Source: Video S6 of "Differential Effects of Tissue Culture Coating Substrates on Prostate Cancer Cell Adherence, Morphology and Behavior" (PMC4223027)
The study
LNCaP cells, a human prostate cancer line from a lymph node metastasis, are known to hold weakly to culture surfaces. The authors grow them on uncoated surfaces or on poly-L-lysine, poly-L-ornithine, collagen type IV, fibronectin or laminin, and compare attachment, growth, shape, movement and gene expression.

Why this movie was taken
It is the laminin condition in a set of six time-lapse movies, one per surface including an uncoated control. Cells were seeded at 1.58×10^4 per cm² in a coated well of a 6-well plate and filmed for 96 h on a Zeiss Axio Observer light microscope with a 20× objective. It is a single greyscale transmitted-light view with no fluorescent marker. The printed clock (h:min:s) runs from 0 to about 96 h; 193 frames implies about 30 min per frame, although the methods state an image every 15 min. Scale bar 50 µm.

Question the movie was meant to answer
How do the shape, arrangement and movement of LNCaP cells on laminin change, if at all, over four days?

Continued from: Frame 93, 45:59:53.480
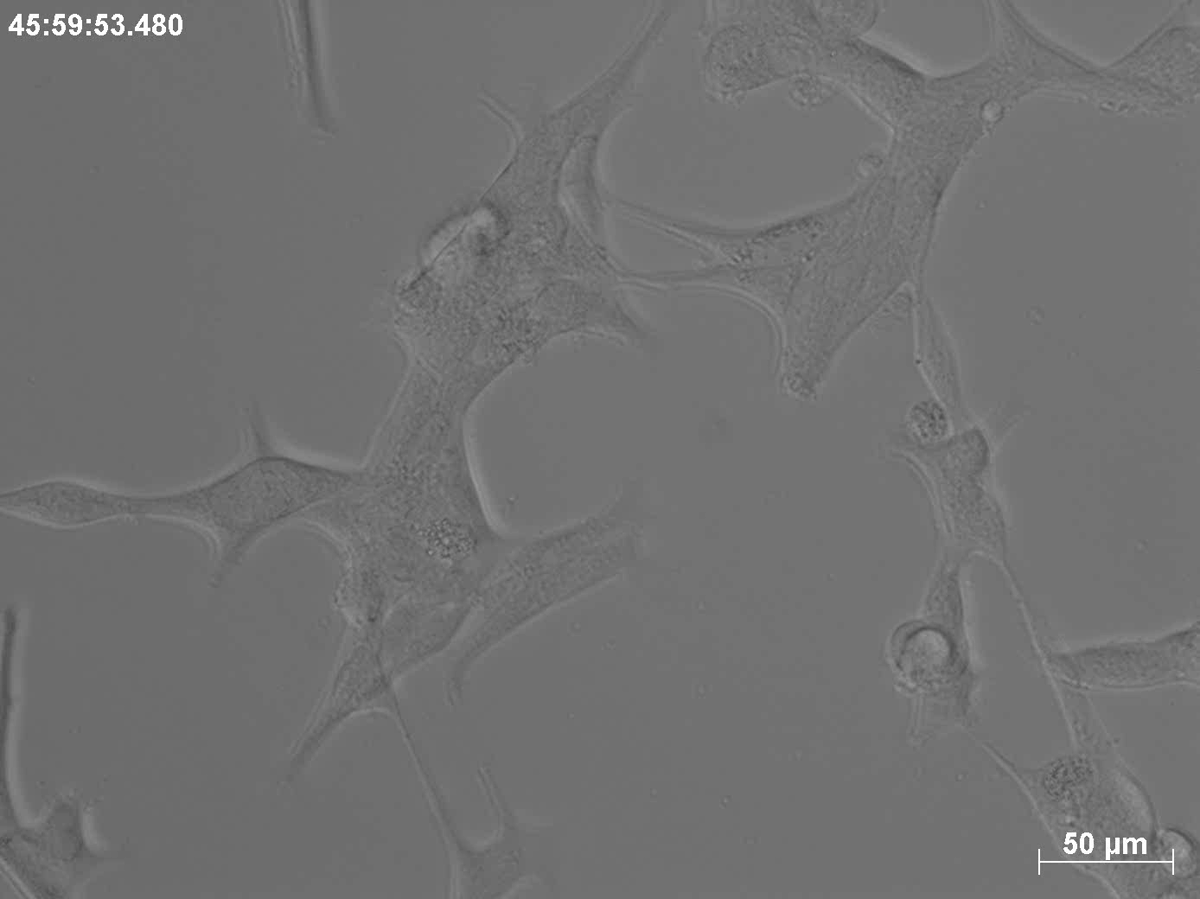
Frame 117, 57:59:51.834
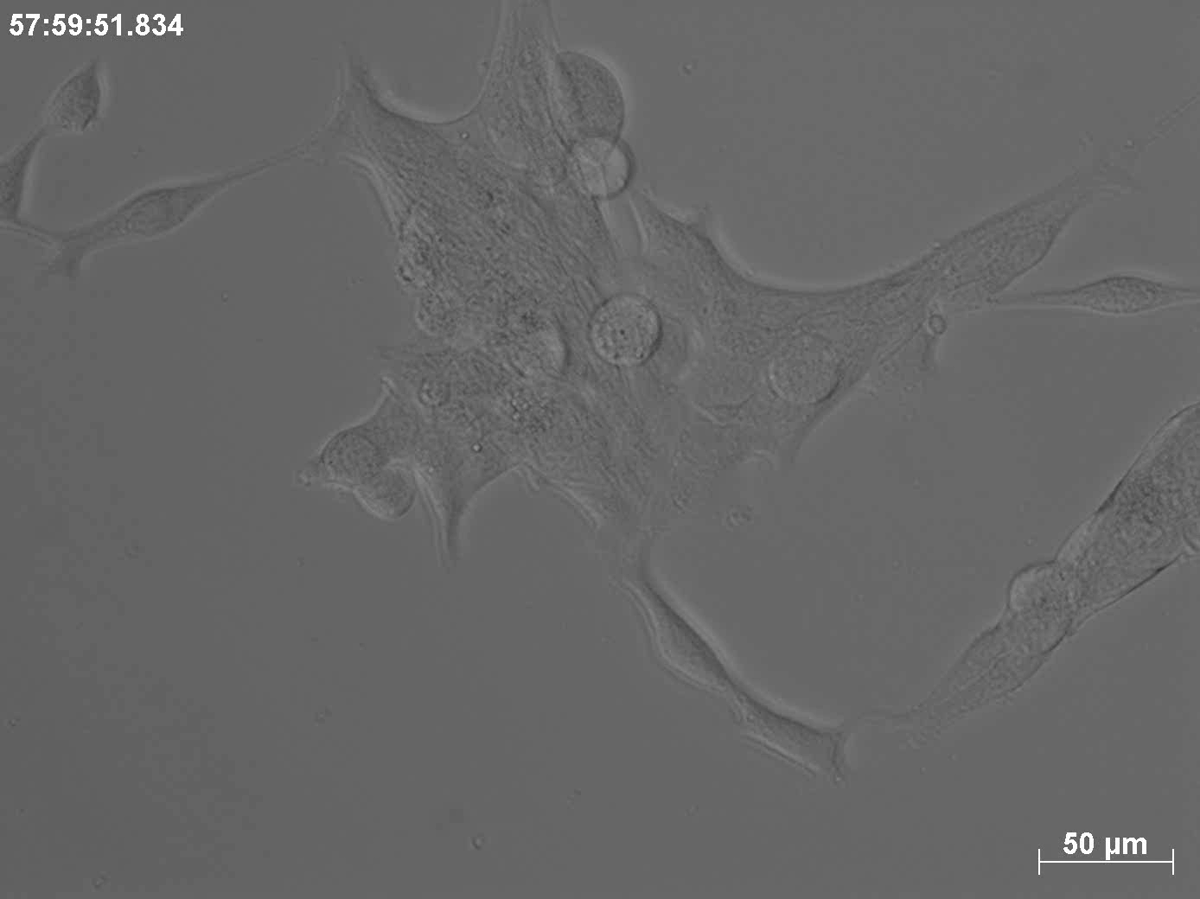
The LNCaP cells first rebuild their ring, then collapse much of it into one broad sheet, so repaired contacts give contraction a new route for gathering cells. By 52 h, processes from the upper group and from cells fanning off the left cluster meet, enclosing several spaces. Between 52 and 54 h the cluster's base pulls up rapidly: an embedded granular body travels about 65 µm, roughly half of it within one 30 min step, while the upper group barely moves. Actomyosin tension, transmitted through cell–cell junctions as weaker laminin adhesions release, probably drives this. The openings close, and the two groups are continuous by 56 h. Aligned ridges across the sheet at 58 h suggest elongated, tensioned cells, though folds are possible. Meanwhile, the bridge to the right-hand cluster thins almost to nothing.

The raised mass seen at 46 h resolves into domes that flatten by 52 h, favouring piled-up or temporarily rounded cells over death alone. Division continues: beside the sheet, a cell rounds into a sphere at 56.5 h, is two smaller spheres at 57 h, and both have re-extended by 57.5 h. Smooth spheres on the sheet itself at 58 h may also be mitotic, but none has visibly split.

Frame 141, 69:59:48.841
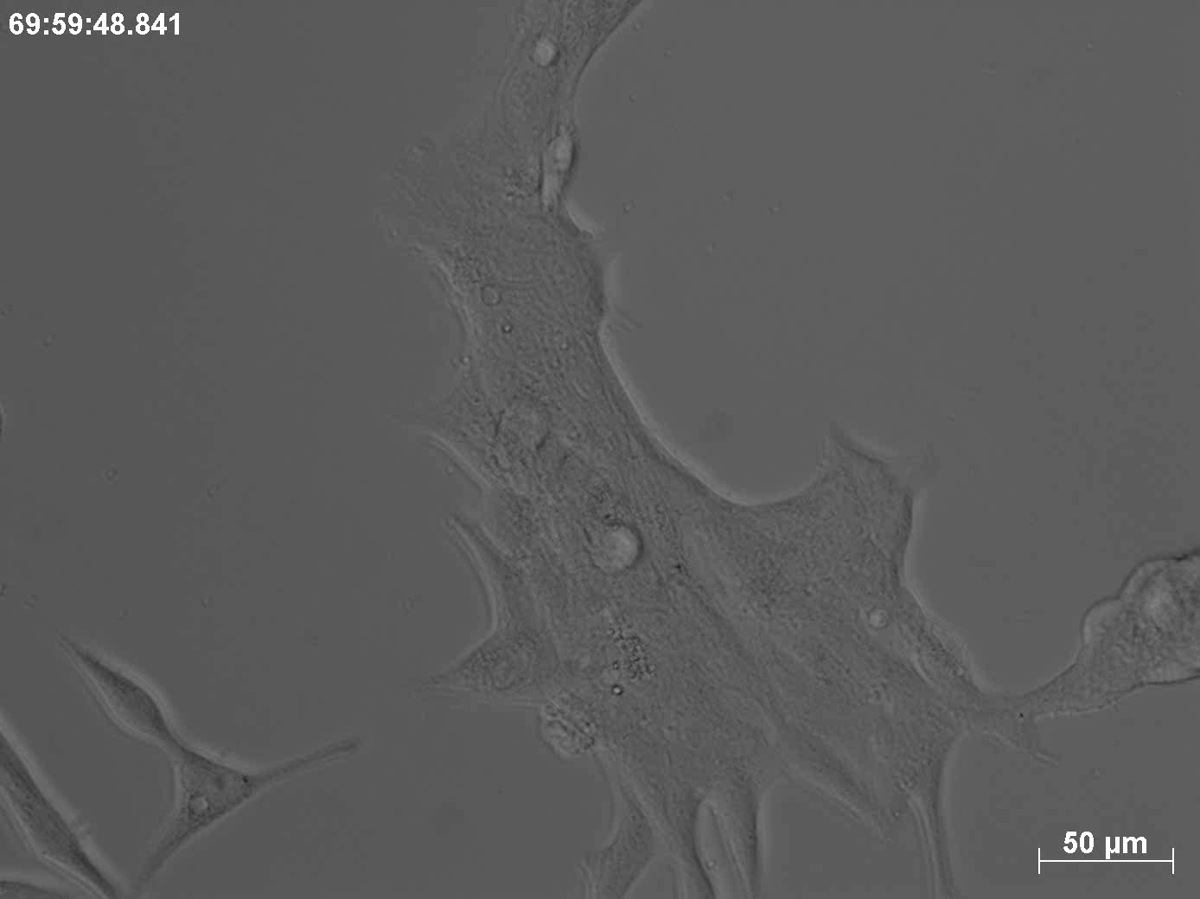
The LNCaP cells now behave as one cohesive sheet that first fills in, then stretches and shifts along its long axis, so spreading again balances contraction. By 62 h it has broadened over the lower openings, and the nearly broken bridge has shortened and thickened, drawing the right-hand cord to the sheet's corner. The right arm instead withdraws, thinning to a spindle cell by 64 h and shortening into the sheet by 66 h.

From 66 h the sheet lengthens and extends several processes from its lower edge. A dome and a granular patch riding on it travel about 80 and 95 µm over 12 h, widening their separation from about 23 to 39 µm, so the tissue deforms as it moves. Protruding edge cells probably grip laminin and pull followers through cell–cell junctions; the aligned ridges fit that tension.

Cells keep dividing in and on the sheet. The clearest case is a large sphere at its upper left at 63 h, which is two touching spheres at 63.5 h; similar doublets follow rounded cells on the stem at 58.5 h and at the lower edge at 61.5 and 63 h. The granular sphere seen at 58 h instead flattens within an hour without a resolved division. The neighbouring dome persists throughout, arguing against normal mitosis and for a piled-up or dying cell.

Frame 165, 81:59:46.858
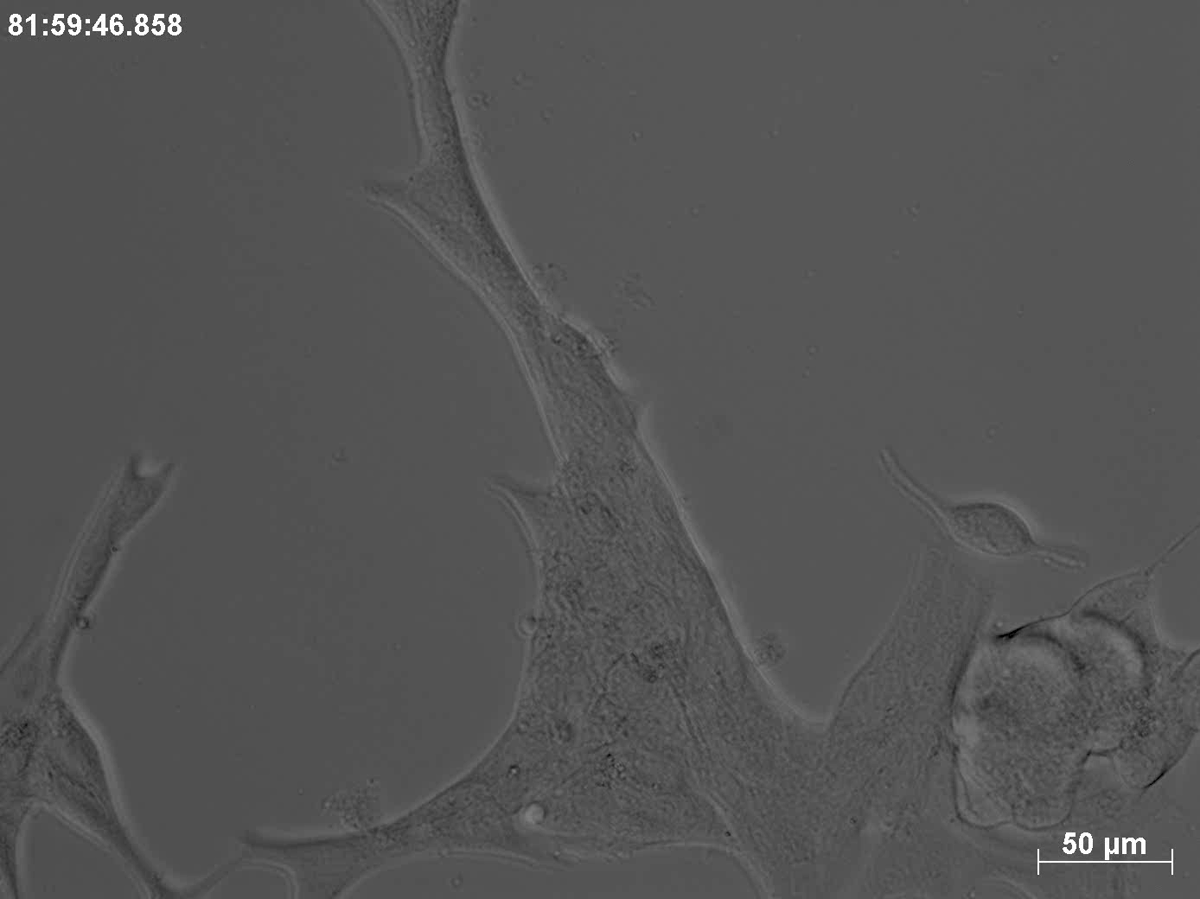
The LNCaP sheet tears open, refills, then meets its neighbour, so neighbour contacts let it repair gaps that traction creates. Its lower right half withdraws between 72 and 74 h, leaving an arch between two legs, and the stretched bridge to the right-hand cluster breaks. Laminin adhesions along that edge probably released under actomyosin tension. The cells then spread back across the gap, filling most of it by 80 h. Meanwhile the detached cluster compacts into a domed mass, and the two abut at 82 h. Above, the stem narrows into a long cord, consistent with tension along its length. The separate left-hand cells join into a branched group, whose process nearly meets one from the sheet.

On the stem, a large sphere at 71.5 h is replaced by two smaller rounded cells at 72 h, which are flat by 72.5 h: a likely division, so daughters still reintegrate while the tissue is under tension. A sphere in a gap near the arch at 74 h and another on the stem at 74.5 h flatten by 75 h without a resolved division. The persistent dome loses its relief at 72 h and a second one above it by 73.5 h, favouring piled-up cells that settle over dying ones. Faint granular remnants now lie beside the sheet, probably shed material.

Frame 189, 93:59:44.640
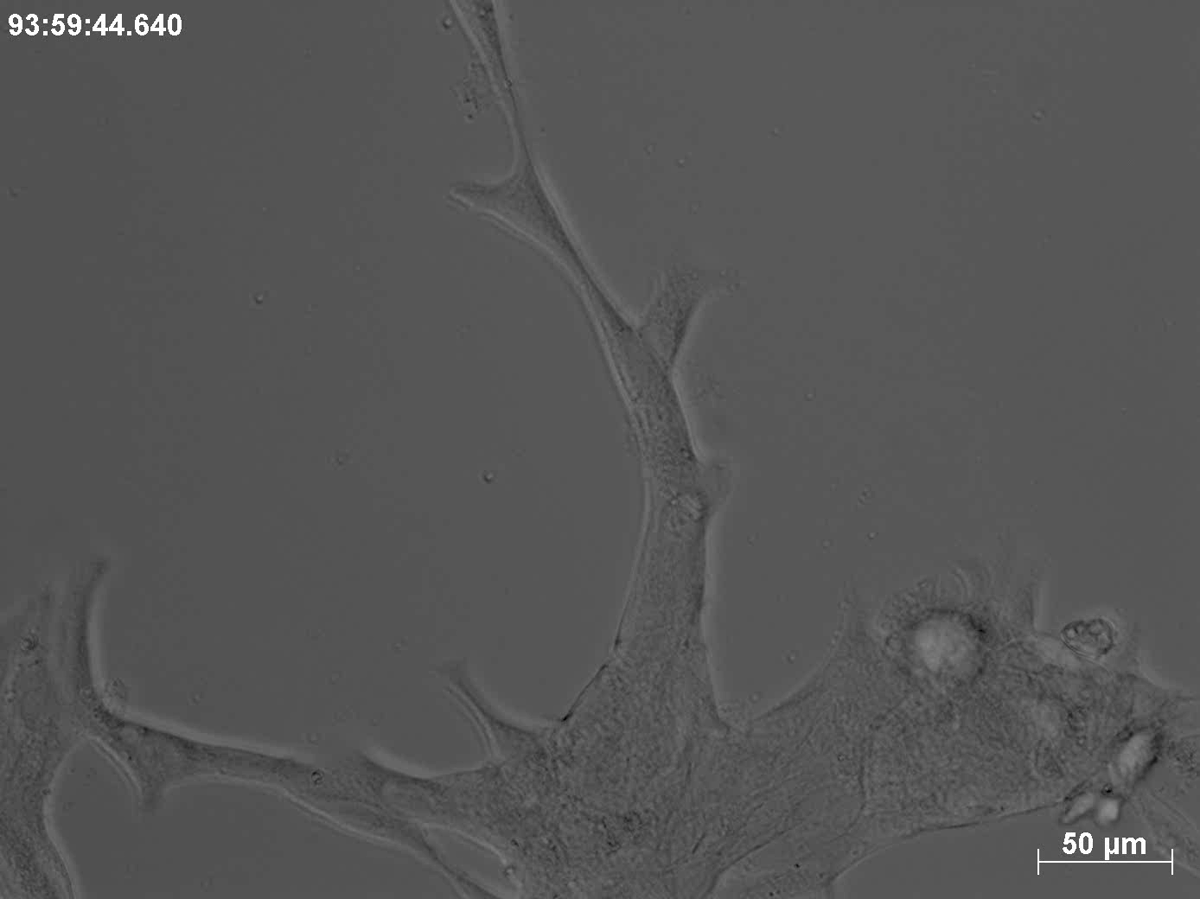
The LNCaP cells absorb their neighbouring groups into one continuous tissue, with spreading on laminin and pulling through cell–cell junctions acting together. The lobed right-hand mass flattens in steps and is mostly merged with the sheet by 94 h, probably as piled-up cells reach laminin. The sheet's body shifts downward while its upper part narrows into a long cord, consistent with tension against attachments above. Its left arm lengthens and forms a continuous bridge to the left-hand group by 94 h.

Single cells are more mobile and can be captured. The spindle cell touches the sheet at 84 h and stays tethered to it by its tip until 86 h; by 86.5 h it is gone from the open surface and a rounded cell bulges from the sheet edge at that spot, then flattens, so it was probably reeled in. A different cell, already in view above by 85 h, wanders toward the cord, nears it at 90 h, contacts it at 92 h and has spread into a side branch by 94 h.

The fringed sphere on the merged sheet could be mitotic or piled up, but no division is resolved. The granular clump and bright bodies nearby are probably dying or shed cells.

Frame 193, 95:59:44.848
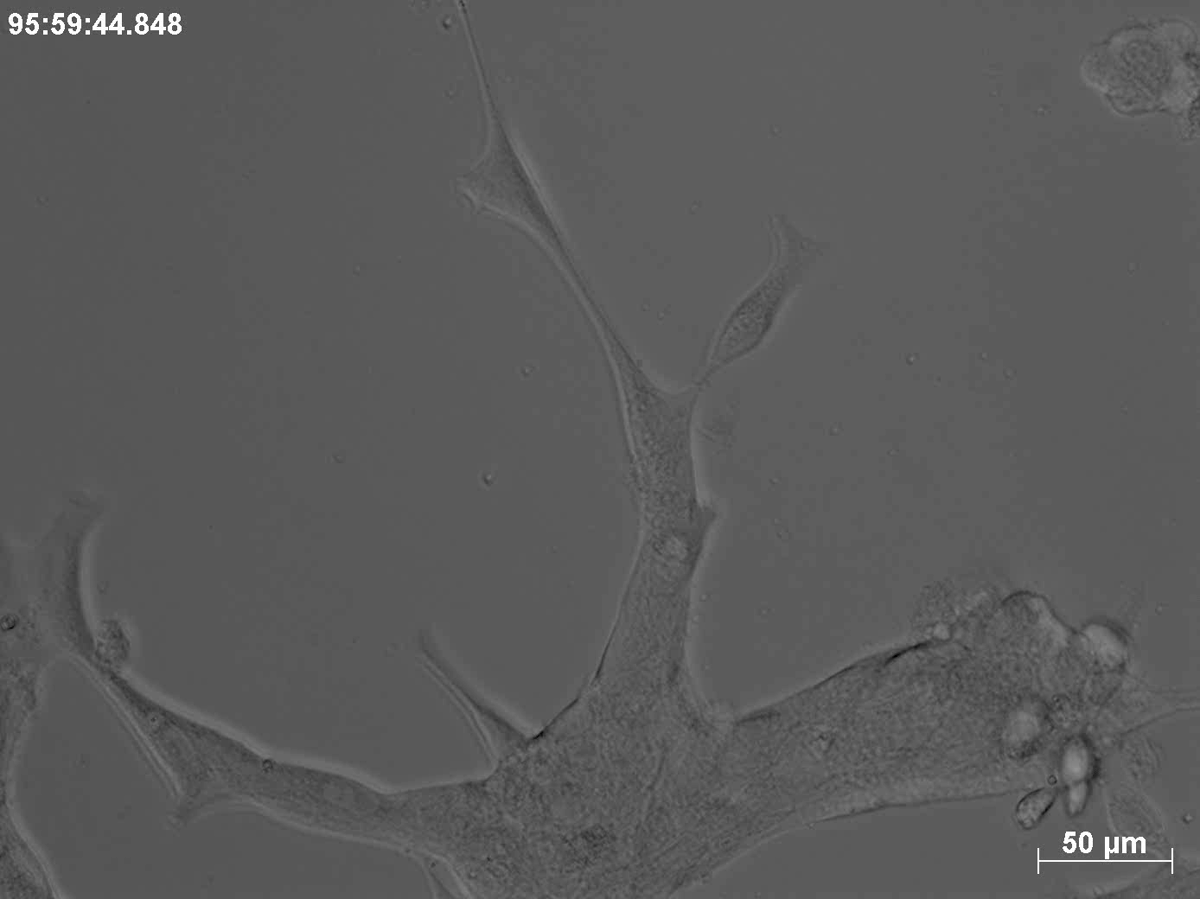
The LNCaP cells end the movie still turning over their contacts, with traction again outpacing spreading along part of the sheet. The right-hand lobe keeps a broad, fringed upper edge until 95.5 h, then pulls it in within 30 min, leaving a straight border and a scalloped, rounded corner. This fits sudden release of laminin adhesions under actomyosin tension. A bright body moves about 30 µm inward from 95 h, probably carried by the contracting sheet. The fringed sphere flattens by 95.5 h without a resolved division, favouring a piled-up cell.

The side-branch cell shows that joining is reversible: it extends outward, becomes spindle-shaped and stays tied to the cord only by a thread. The left bridge thickens and closes an opening, while the upper cord thins. A lobed aggregate arrives abruptly, perhaps loosely attached.

Over four days, rounded clumps became a spread yet cohesive, mobile and dividing tissue on laminin. The study's uncoated movie also reaches spread, networked cells, so laminin's visible effect here is probably on how early cells spread and move.

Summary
LNCaP cells on laminin balance gripping the surface, holding one another and contracting, and they divide throughout. Integrins probably provide the grip, E-cadherin the cohesion and actomyosin the tension; none is labelled here. At 0 h the cells are mostly round, in chains and clumps. They spread mainly between 6 and 8 h, and by 12 h most are flat, spindle-shaped or branched. From 13 to 32 h they join into a network whose cords shorten, merge and sometimes break. One large ring forms by 38–40 h, parts by 44.5 h, reconnects by 52 h, then collapses into a sheet by 56–58 h. The sheet stretches and shifts until 70 h, partly withdraws at 72–74 h, and refills by 80 h. It joins neighbouring groups by 94 h, yet its edge still retracts after 95.5 h. More than ten cells round up and become doublets within about 30 min between 14 and 72 h, most clearly at 18, 44, 57 and 63.5 h; most daughters flatten back among their neighbours.

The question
On laminin, LNCaP shape changes from round to flat, elongated or branched, mostly within 12 h (compare 0 and 17.5 h). Arrangement changes from clumps to cords and open rings (34 h), then to a broad cohesive sheet with arms (70 and 96 h). Movement changes from shifting of whole clumps to crawling, retraction and collective displacement, including marks on the sheet carried about 80–95 µm between 58 and 70 h. This movie answers the descriptive question clearly for this field. The study's uncoated movie offers a partial control: there most cells are still round at 8 h and clumps shift far less in the first 12 h, but a branched network also forms by 24 h and an open sheet later. Laminin therefore probably advances spreading and movement rather than creating a new shape or arrangement. One field per condition, with different starting clumping, cannot prove this, and cells crossing the field edges prevent reliable growth counts.

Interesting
1. Cords thin and part, and freed cells shorten, pile up or re-extend (40.5, 44–44.5, 72–74 and 95.5–96 h). Contractile tension may drive both gathering and rupture. I am fairly confident that tension contributes, less so about which adhesion fails. Blebbistatin or ROCK inhibition, laser cutting of cords, and E-cadherin and paxillin reporters would test this.

2. Spreading begins late, with most of it after 6 h, yet sooner than in the uncoated field. Cells may need to restore integrins after detachment, or to crawl out of stacks onto the surface, and laminin may shorten that wait. The lag is clear; its cause is a guess. Blocking α6 or β1 integrin, comparing enzymatic with enzyme-free detachment, and seeding single cells on both surfaces would separate these explanations.

3. Rounding has several meanings. Many spheres split into doublets, but others flatten singly (25, 58–59 and 74–75 h), and one dome persists from 58 h to about 72 h. Dividing cells mostly stay in contact with the tissue, which fits reports that mitotic cells weaken matrix adhesion but strengthen adhesion to neighbours (PMC10104879). I am confident that division is common here, less so about each case at 30 min sampling. H2B-GFP with a membrane marker and a caspase-3 reporter, filmed every few minutes, would distinguish division, piling and death.

